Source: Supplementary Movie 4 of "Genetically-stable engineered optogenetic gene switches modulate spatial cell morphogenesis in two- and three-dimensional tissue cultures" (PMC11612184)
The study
The authors put blue- and red-light gene switches stably into the genomes of mammalian cell lines and test whether light can control cell death or signalling at chosen places and times.

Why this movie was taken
It is the erythromycin control for a local 488 nm laser illumination experiment. The spheroid is made of CHO-K1 cells carrying a blue-light switch designed to express MLKL-N, an effector of necroptosis (a lytic cell death). Erythromycin (2 µg/mL) inhibits DNA binding by the switch's E protein. Green is constitutive EGFP in the cells; blue is SYTOX Blue, which stains nuclei of dead cells. Confocal imaging, 10x objective, spheroid embedded in agarose. The laser-targeted region is not marked in the frames seen. The related figure shows z-stack projections; whether the movie does too is not stated. The description says 20 h, but the printed clock runs from 00:00 to 24:22 h (44 frames, about 34 min apart on average). Scale bar 100 µm.

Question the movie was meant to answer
With erythromycin present, does cell death or EGFP signal change in the spheroid during local laser illumination, and if so where and when?

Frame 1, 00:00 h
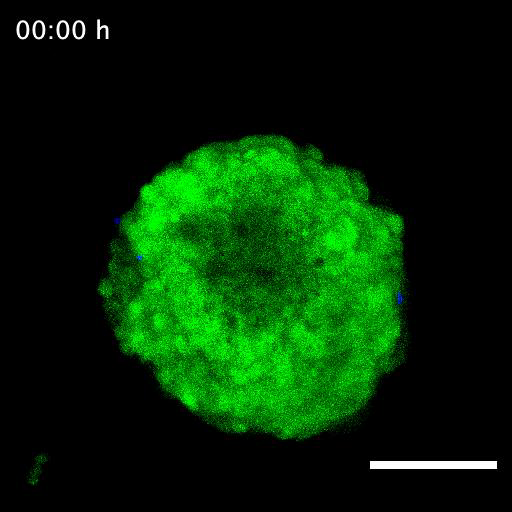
The CHO-K1 cells have packed into a compact spheroid about 240 µm across, and nearly all of it looks alive at the start. The cells make EGFP constitutively, so a cell that keeps its membrane intact holds the protein in its cytosol. They also carry a switch in which the E protein binds operator DNA and, under blue light, probably brings a transcriptional activator to the promoter driving MLKL-N. In other cells, this MLKL fragment assembles at the plasma membrane and ruptures it; EGFP would then leak out and SYTOX Blue would reach the DNA. Here erythromycin should keep the E protein off its operator, so 488 nm light should find no switch to activate. The control therefore tests whether laser light, dye and long culture kill cells without MLKL-N.

EGFP fills the rounded, closely packed outer cells, with cell-to-cell differences that probably reflect expression level. SYTOX Blue marks only three small spots at or near the rim, a low background of dead cells or debris. The dimmer core lacks SYTOX signal, so it is not evidence of death; light loss with depth or weaker expression could explain it, although poor dye penetration could hide dead cells there.

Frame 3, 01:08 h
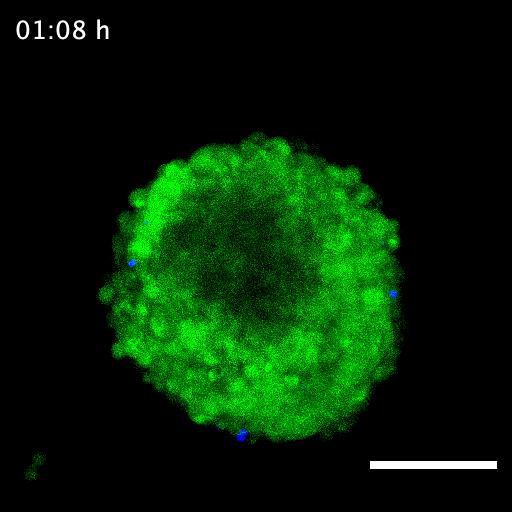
The spheroid stays almost entirely viable through the first hour, with only scattered death at its surface. Two SYTOX-positive spots persist on opposite flanks, a third has faded, and a new, larger one appears at the rim by 01:08, probably one or two cells whose membranes failed or a dead cell that moved into view. This does not yet show that erythromycin is working: even an active switch would need time to transcribe, translate and accumulate MLKL-N.

The surface cells now bulge as separate rounded bodies, either because they have loosened contacts and shifted or because a different level is being sampled. EGFP falls progressively in the core and the dim zone widens, yet no SYTOX appears there and the spheroid keeps its diameter. Lytic leakage is therefore not supported; a slightly deeper optical level or bleaching fits better, although poor dye access still limits what SYTOX can report from the core.

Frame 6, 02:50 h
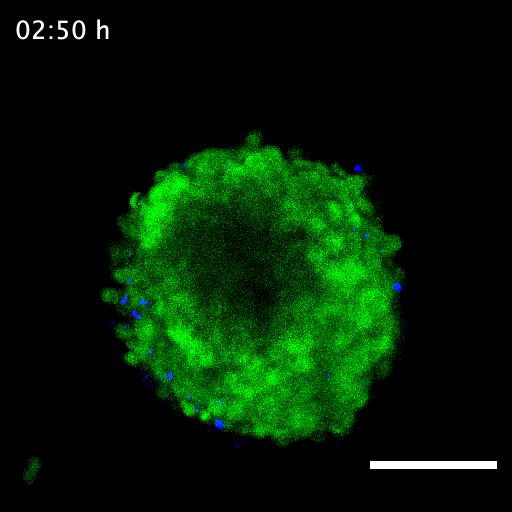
Cells are now dying in the outer layer, mostly along one flank. SYTOX Blue entry shows that their membranes have failed: a few positive nuclei or fragments appear there by 01:42, more by 02:16, and by 02:50 a scattered arc runs along that rim, just beyond the patch of strongest EGFP. The opposite side gains only a few spots.

This clustering suggests a local cause, but the laser target is unmarked. Phototoxicity, MLKL-N made through incomplete erythromycin block, or fragile, loosely attached cells could each explain it; easier dye access or a shift in focal level could exaggerate it. The timing does not exclude MLKL-N, since a few hours could allow some expression.

Most neighbouring cells still retain EGFP and the spheroid keeps its size, so death remains limited. The core dims slightly further without SYTOX signal, which still gives no evidence of lysis there.

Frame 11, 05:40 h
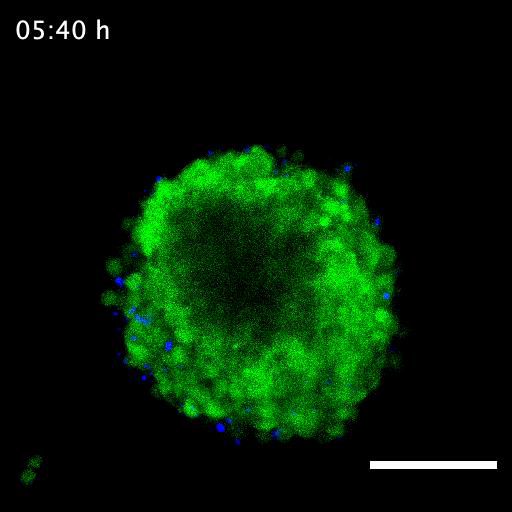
Cells keep dying in the outermost layer, though more slowly, and the count of SYTOX-positive nuclei or fragments rises from about 24 at 02:50 to about 37 at 05:40. The flank that lost cells first still carries nearly two thirds of them, while from about 03:58 small new spots also appear around the top rim. The added spots at the top fit turnover of exposed, loosely attached cells, but the persistent bias leaves a local cause possible, including the laser, scattered light or incomplete erythromycin block.

One rim cell probably shows lysis directly: by 03:24 its EGFP forms a ring around a dark centre, perhaps a large vacuole, and by 03:58 EGFP is gone and a faint SYTOX patch lies in its place. That sequence suits lytic death but does not identify MLKL-N as the cause.

Most shell cells retain EGFP. The spheroid has contracted slightly, from about 236 to 228 µm across. Away from it, two EGFP-positive cells that were already a two-lobed pair at the start draw together into one elongated body by 03:58 and round up separately again by 05:06, so this need not be a division. The dim core still shows no SYTOX.

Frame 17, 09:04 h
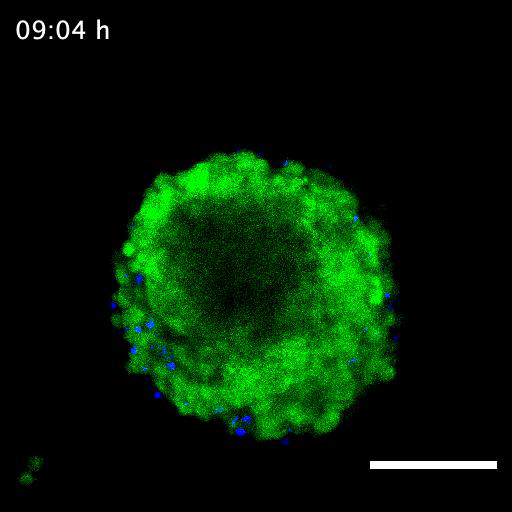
The spheroid holds a low, roughly steady number of dead cells while its outer layer rearranges. On the flank that lost cells first, SYTOX-positive nuclei persist and shift a little, with no large net gain. A second small cluster builds at the adjoining rim from about 07:22. The spots at the top and opposite rim come and go without accumulating much signal, so death stays biased to one side and a local cause remains possible.

On that first flank, a smooth-edged EGFP-positive mass becomes distinct from 06:14 and dark gaps open outside it, forming a cleft by 09:04. Most of the flank's SYTOX-positive nuclei lie in the looser layer beyond. Living cells are probably tightening their contacts and leaving dead or poorly attached cells outside, but EGFP loss from lysed cells could also create the gaps.

The shell elsewhere retains EGFP, as does the detached pair. The core stays dim and SYTOX-negative, so extensive lysis is still not seen.

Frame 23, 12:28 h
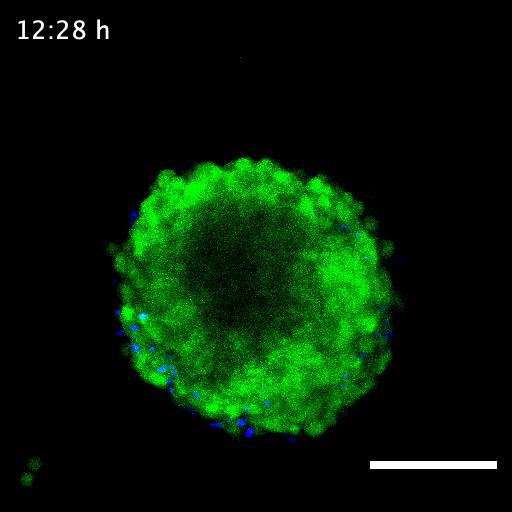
The outer layer closes up again while death stays sparse and peripheral. On the flank that lost cells first, the cleft narrows and is largely filled by EGFP-positive cells by 10:46, and the outline there is smoother by 12:28. Living cells probably moved or spread into the gap, though a small change in optical level could contribute. The cleft was therefore transient, which weakens my earlier idea that living cells were sealing themselves off from dead ones.

SYTOX-positive nuclei or fragments still form an arc along that flank and the adjoining rim, shifting with little clear net gain. Elsewhere, a patch on the upper rim enlarges at 11:20 and then shrinks, and small spots scatter on the opposite side. At 11:54 and 12:28 one SYTOX spot overlaps bright EGFP on the first flank. A SYTOX spot already lay there at 11:20 without that EGFP, so a living cell over, against or around an older corpse fits better than a cell caught dying.

No progressive lysis follows: the shell keeps its EGFP and even brightens slightly, and the dim core remains SYTOX-negative. In the paper's drug-free counterpart, one side has by this age become a dense SYTOX field without EGFP. The contrast supports an effective erythromycin block, although the illuminated site here is unmarked.

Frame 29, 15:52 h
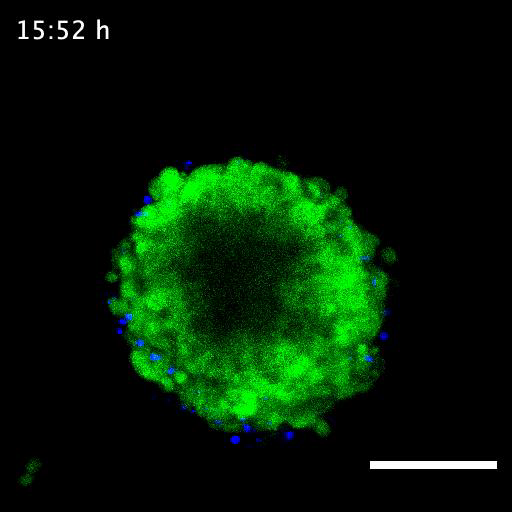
The spheroid keeps a small population of dead cells at its edge without passing into widespread lysis. On the flank that lost cells first, SYTOX-positive nuclei or fragments remain but look sparser by 15:52, so older corpses are probably dispersing, losing stainable DNA or leaving the optical level about as fast as new ones appear. New SYTOX spots at the upper rim on that side, clearest from 15:18, and compact ones just outside the lower rim suggest dead cells lying loosely on the surface, possibly being shed.

The spot that overlapped EGFP at 12:28 loses that overlap by 13:02 while its SYTOX persists. Because the spot predates the overlap, a living neighbour moving off a corpse fits better than a dying cell leaking its EGFP.

Living shell cells stay EGFP-positive and keep rearranging, with some dark gaps reopening on the first flank. The core dims a little more, still without SYTOX, while the shell brightens, so uniform bleaching does not explain it; depth, or greater light loss through a denser shell, remains likelier than lysis. The spheroid keeps contracting slowly, to about 216 µm across, some 8% less than at the start. Erythromycin block remains plausible.

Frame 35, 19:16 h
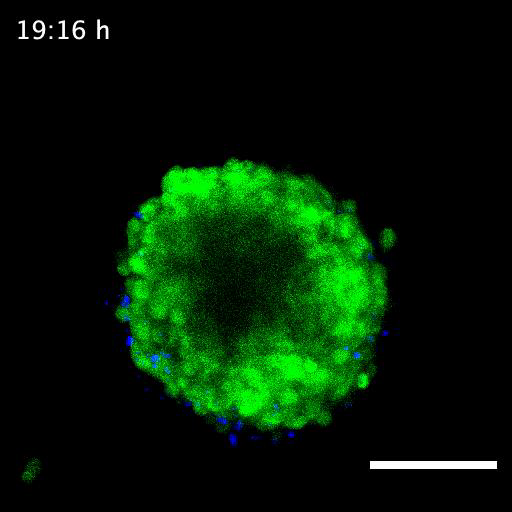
Dead cells and living neighbours keep shifting past one another in the outer layer, while the living shell persists. The most striking encounter lies on the flank opposite the densest SYTOX arc: at 16:26 a rounded cell carries both bright EGFP and SYTOX, and by 17:00 the EGFP is gone and a compact SYTOX spot remains. This looks like a fresh rupture, but at 15:52 a SYTOX spot without EGFP already lay beside a bright EGFP-positive cell there. A living cell briefly covering or engulfing an existing corpse therefore fits at least as well, although that cell may itself have died or left the optical level when its EGFP vanished. MLKL-N is not needed to explain such an isolated event; late apoptotic cells also become leaky.

Along the densest arc, compact SYTOX spots give way to clusters of smaller ones, some just inside EGFP-positive cells. Corpses are probably breaking up, with neighbours covering or engulfing fragments. Loose spots near the upper rim dwindle, probably shed or out of focus.

Total SYTOX shows no clear rise, and the core stays dim and SYTOX-negative. Sparse turnover after 19 h again fits effective erythromycin block without proving it.

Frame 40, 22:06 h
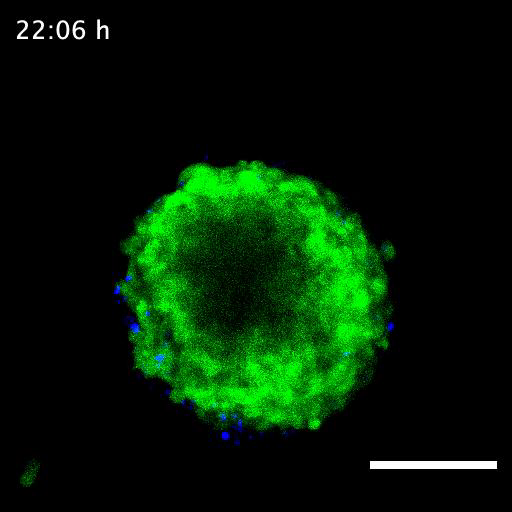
The spheroid stays in slow turnover, with living cells rearranging around a small, nearly constant set of corpses. On the flank that lost cells first, a SYTOX-positive cluster remains among EGFP-positive cells from 19:16 to 22:06, gathering from several specks toward one main spot. A ruptured cell should lose its soluble EGFP much sooner, so this overlap fits fragments covered or engulfed by living neighbours better than a prolonged death, although signal from another depth could also overlap.

Just above that cluster, the dark cleft reopens from about 20:58 between the outer cells and the inner mass. Its return without a burst of SYTOX suggests shifting contacts more than new lysis.

On the opposite side, a detached cell comes to lie against the shell and its EGFP dims, with at most faint SYTOX by 22:06; it may be failing or leaving focus. Nearby SYTOX spots fade without replacement. The shell keeps its EGFP, and the core stays dim and SYTOX-negative, so late, spreading death is still not seen.

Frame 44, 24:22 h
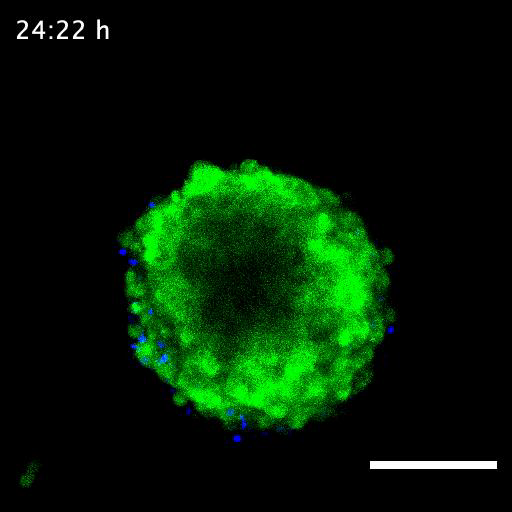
The spheroid ends the recording alive across most of its visible shell, still losing or rearranging only a few cells at its edge. On the flank that lost cells first, the outer layer loosens further: from 22:40 rounded EGFP-positive cells stand apart, and by 24:22 a dark cleft separates a longer row of them from the inner mass. Weakened cell contacts probably explain this, since these cells keep their EGFP; a small change in optical level could exaggerate it.

SYTOX-positive nuclei or fragments persist among these cells and shift along the rim, so the spots farther up it may be displaced corpses rather than new deaths. On the opposite side, SYTOX-positive fragments lie against the dimming detached cell at 23:14 and 23:48, yet a rounded EGFP-positive cell without clear SYTOX is there at 24:22. Debris passing over a living cell fits better than its death.

Over 24 h, then, death stays sparse, peripheral and biased to one flank, ending at about 24 SYTOX spots without spreading lysis. The core remains dim and SYTOX-negative, so its state is ambiguous. The paper's drug-free spheroid instead ends with a dense SYTOX-positive zone that has lost its EGFP. This contrast supports effective erythromycin block; the unmarked laser site and single spheroids keep it from being proof.

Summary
CHO-K1 cells form a spheroid in which intact cells retain cytosolic EGFP, while SYTOX Blue enters only cells with failed membranes. Erythromycin should keep the E protein off its operator, so that blue light cannot induce MLKL-N, a membrane-rupturing necroptosis effector.

At 00:00 the spheroid carries about three SYTOX spots. They rise to about 24 by 02:50 and 37 by 05:40, mostly along one flank of the outer layer. They then fluctuate between about 24 and 38 until 24:22, probably because new deaths roughly balance corpse breakup, shedding or movement out of focus. Living cells rearrange, and a cleft on that flank opens by 09:04, narrows by 10:46–12:28 and reopens late. The shell keeps its EGFP, while the core dims, mostly by 02:50, without SYTOX. The outline contracts steadily, from about 236 µm across to 219 µm by 12:28 and 210 µm by 24:22.

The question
Largely answered for this spheroid. Some death occurs with erythromycin present: SYTOX spots rise between 00:00 and 05:40, favour one flank, then stay sparse and peripheral. EGFP falls in the core, mainly early, and dips in the shell, which then recovers; the biased flank ends somewhat brighter than at 02:50. No lasting EGFP-negative, SYTOX-rich zone develops. In the paper's drug-free counterpart (Supplementary Movie 3), spots are also few and scattered for about 4 h; then one side fills with SYTOX by about 06:50, loses EGFP by about 10 h and stays that way. A heavily imaged spheroid (Supplementary Movie 5) loses most of its EGFP to spreading death. Erythromycin block is therefore well supported, and the early scattered deaths do not require MLKL-N. Dense death in both comparison movies starts on the same side of the field as the biased flank here, so that flank may be the target; this is a guess, because the target is unmarked. Weak phototoxicity or slight leak through the block cannot be excluded without an unlit control.

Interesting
First, the spheroid's outline shrinks by about a tenth while its surface stays mostly alive. Cells may compact or be shed, or the optical section may have shifted. Confidence is high for the outline, low for the cause; full z-stacks with nuclear counts would tell.

Second, the core and shell diverge: the core stays dim while the outer shell brightens by about a fifth after 02:50. Uniform bleaching alone explains this poorly. The core also dims within about 2 h in both comparison movies, so erythromycin is not needed for it. Early bleaching followed by renewed expression in the shell, denser packing or changed depth could contribute. Confidence is moderate for the pattern, low for the cause; cleared sections with a second constitutive reporter and a hypoxia stain would help.

Third, the flank with most SYTOX repeatedly loosens, and SYTOX spots briefly overlap EGFP-positive cells. In the encounters at 11:54–12:28 and 16:26, a SYTOX spot was already present before the overlap and remained afterwards, so living cells probably move over, or engulf, older corpses. Dead cells may weaken contacts, or weakly attached cells may die more readily. Confidence is moderate for the association, low for engulfment. High-resolution z-stacks with membrane and lysosome markers could test engulfment; moving the laser target could test a light effect.

